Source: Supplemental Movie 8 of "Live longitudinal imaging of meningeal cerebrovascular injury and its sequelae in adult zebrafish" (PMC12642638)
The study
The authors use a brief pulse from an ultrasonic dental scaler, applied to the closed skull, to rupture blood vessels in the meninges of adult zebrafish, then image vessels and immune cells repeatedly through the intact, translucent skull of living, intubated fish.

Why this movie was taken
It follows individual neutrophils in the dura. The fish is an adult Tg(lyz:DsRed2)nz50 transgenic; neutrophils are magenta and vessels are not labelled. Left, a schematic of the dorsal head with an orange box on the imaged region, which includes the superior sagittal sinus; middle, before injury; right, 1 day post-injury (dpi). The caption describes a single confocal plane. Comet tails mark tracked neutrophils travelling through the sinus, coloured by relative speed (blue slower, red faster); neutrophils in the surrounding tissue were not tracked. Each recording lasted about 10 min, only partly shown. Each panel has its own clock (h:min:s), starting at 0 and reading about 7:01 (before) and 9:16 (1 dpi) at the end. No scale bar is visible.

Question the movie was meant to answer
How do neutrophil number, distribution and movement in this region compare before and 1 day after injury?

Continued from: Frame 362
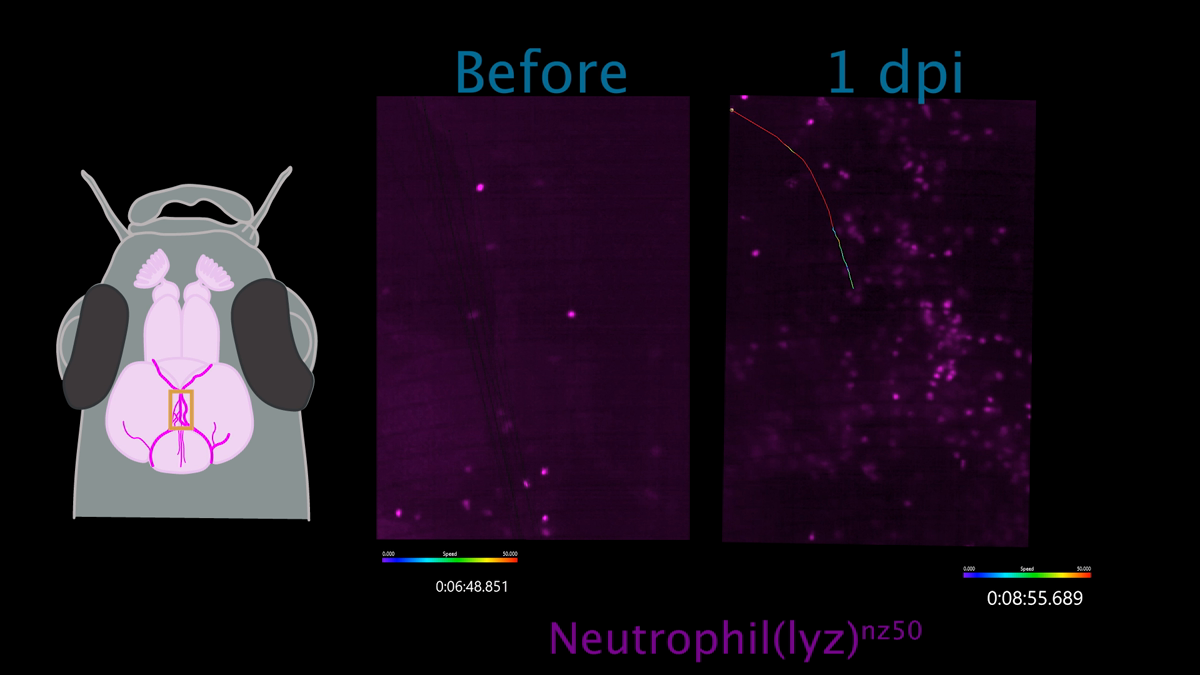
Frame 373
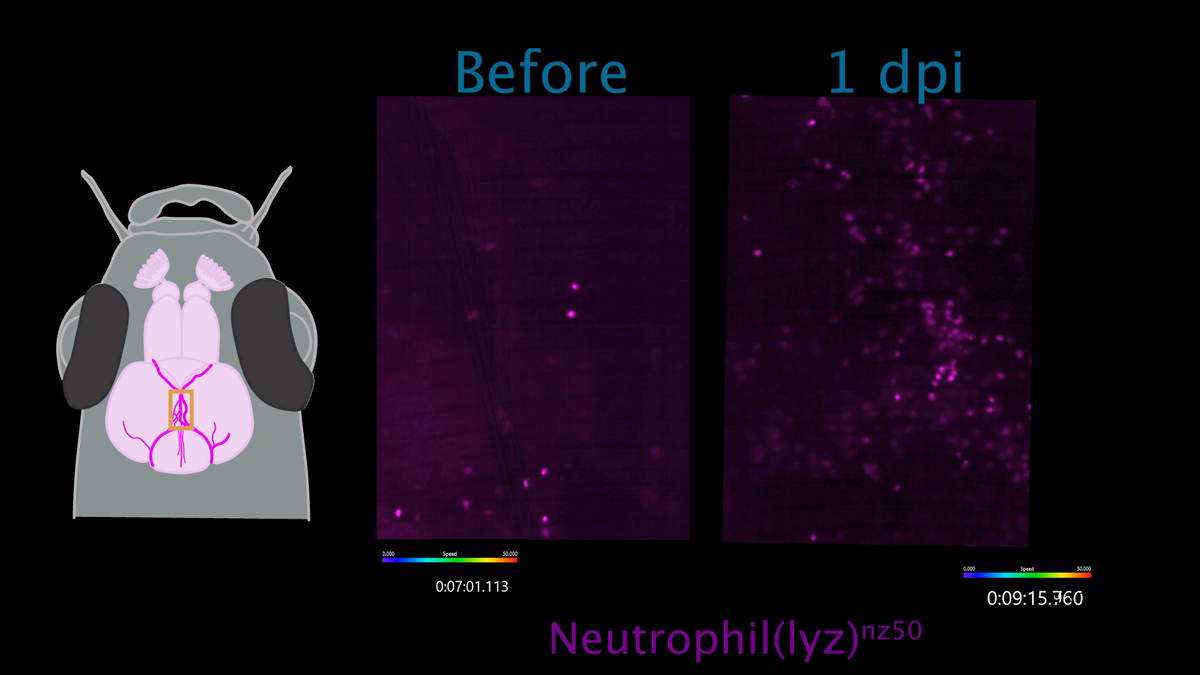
A slow passing neutrophil and an anchored one lie side by side in the uninjured dura. An untracked cell appears just caudal to the lone bright neutrophil at about 6:54, draws level with it by 6:59, and continues rostrally by 7:01. The anchored cell stays put. The steady passage suggests flow through a vessel, so the anchored cell probably sits at the wall or just outside it. Another untracked neutrophil glides rostrally and laterally out of the field within about 10 s, completing the run it began in the last interval.

At 1 dpi, the last tracked cell has left and only its trail fades. No new tracked cell follows over about 20 s, but untracked neutrophils still move rostrally through both branches, while the dense population holds its place. Flow, slow passage and brief arrest thus occur in both states. Injury visibly adds a large retained population, probably built up before this recording, and heavier traffic past it, with more cells creeping along the way. Vessel and tissue locations remain unresolved.

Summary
Neutrophils reach the dura in blood. Some pass straight through, while others are held at vessel walls or in tissue. Their paths trace two parallel branches of the sinus that converge rostrally, both before and after injury. Before injury the region is sparse: about twenty cells are discernible at the start, and only a few keep their places, including a lone bright cell anchored for the full 7 min. Cells travel rostrally, most taking about 10–45 s over the stretch in view, with a few tracks jumping across in a second or two. Two held cells are seen to let go and rejoin the flow, one at about 0:36 and one at 4:55 after nearly a minute.

At 1 dpi well over a hundred neutrophils are already present at 0:00, and most hold position. Shared drift accounts for most of their small displacement, and general dimming late on, probably bleaching or a focus change, should not be read as departure. Traffic past them is nearly continuous. Many neutrophils, most of them untracked, run rostrally through both branches, one of which passes through the dense population. In the tracked branch, cells slow midway and accelerate at a lateral bend; one stops from about 3:42 to 4:21, then moves on. In the other branch, several creep along the edge of the dense cluster (about 2:17, 3:31, 5:11, 7:20 and 8:39) before speeding up. None visibly joins the retained population for good, so most of it was probably recruited earlier.

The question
Largely answered for this fish and plane. The first frames clearly show more neutrophils at 1 dpi and a change from scattered cells to a patchy, clustered population near the midline and to one side. The last frames show that this population persists. Movement differs in three ways. Most cells seen at 1 dpi are retained. Sinus traffic is heavier: about six followable transits per minute, against about two before. And passage through the middle of the branches is slower, about one cell diameter per second against roughly one to three before, with some cells far slower still. This agrees with the authors' heading for the movie, that neutrophils move slower through the sinuses after injury. The fastest cells are poorly sampled in both recordings, so these figures describe mainly the slower traffic, and more visible transits may partly reflect slower cells being easier to follow. One fish region, one plane and unlabelled vessels leave recruitment timing and extravasation unresolved. A companion movie from the study shows neutrophils accumulating in the dura over the first 12 h after injury, consistent with earlier recruitment.

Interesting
First, neutrophils at 1 dpi slow along the same stretches, one of them beside the dense cluster. This could mark a wider lumen, a joining branch or a sticky endothelial patch. I am confident of the repetition. Cells that pass a stopped or creeping neighbour make wall contact likely, but lanes of different flow could mimic it. Labelling vessels, tracking red cells alongside neutrophils and blocking selectins would separate flow from adhesion.

Second, the retained neutrophils scarcely migrate over 9 min: those that can be matched mostly stay within about a cell diameter once drift is removed. They may have finished migrating, be arrested in vessels or be trapped in clot. I am fairly confident of the stillness, less so within crowded clusters. Volume imaging with vessel and fibrin labels, from hours to days after injury, would test this.

Third, neutrophils are held temporarily in uninjured dura as well as at 1 dpi, suggesting baseline surveillance by reversible adhesion that injury may intensify. Release is directly seen in both states, but the cases are few and the adhesion is inferred. Fast volume imaging with labelled endothelium and integrin blockade would help.

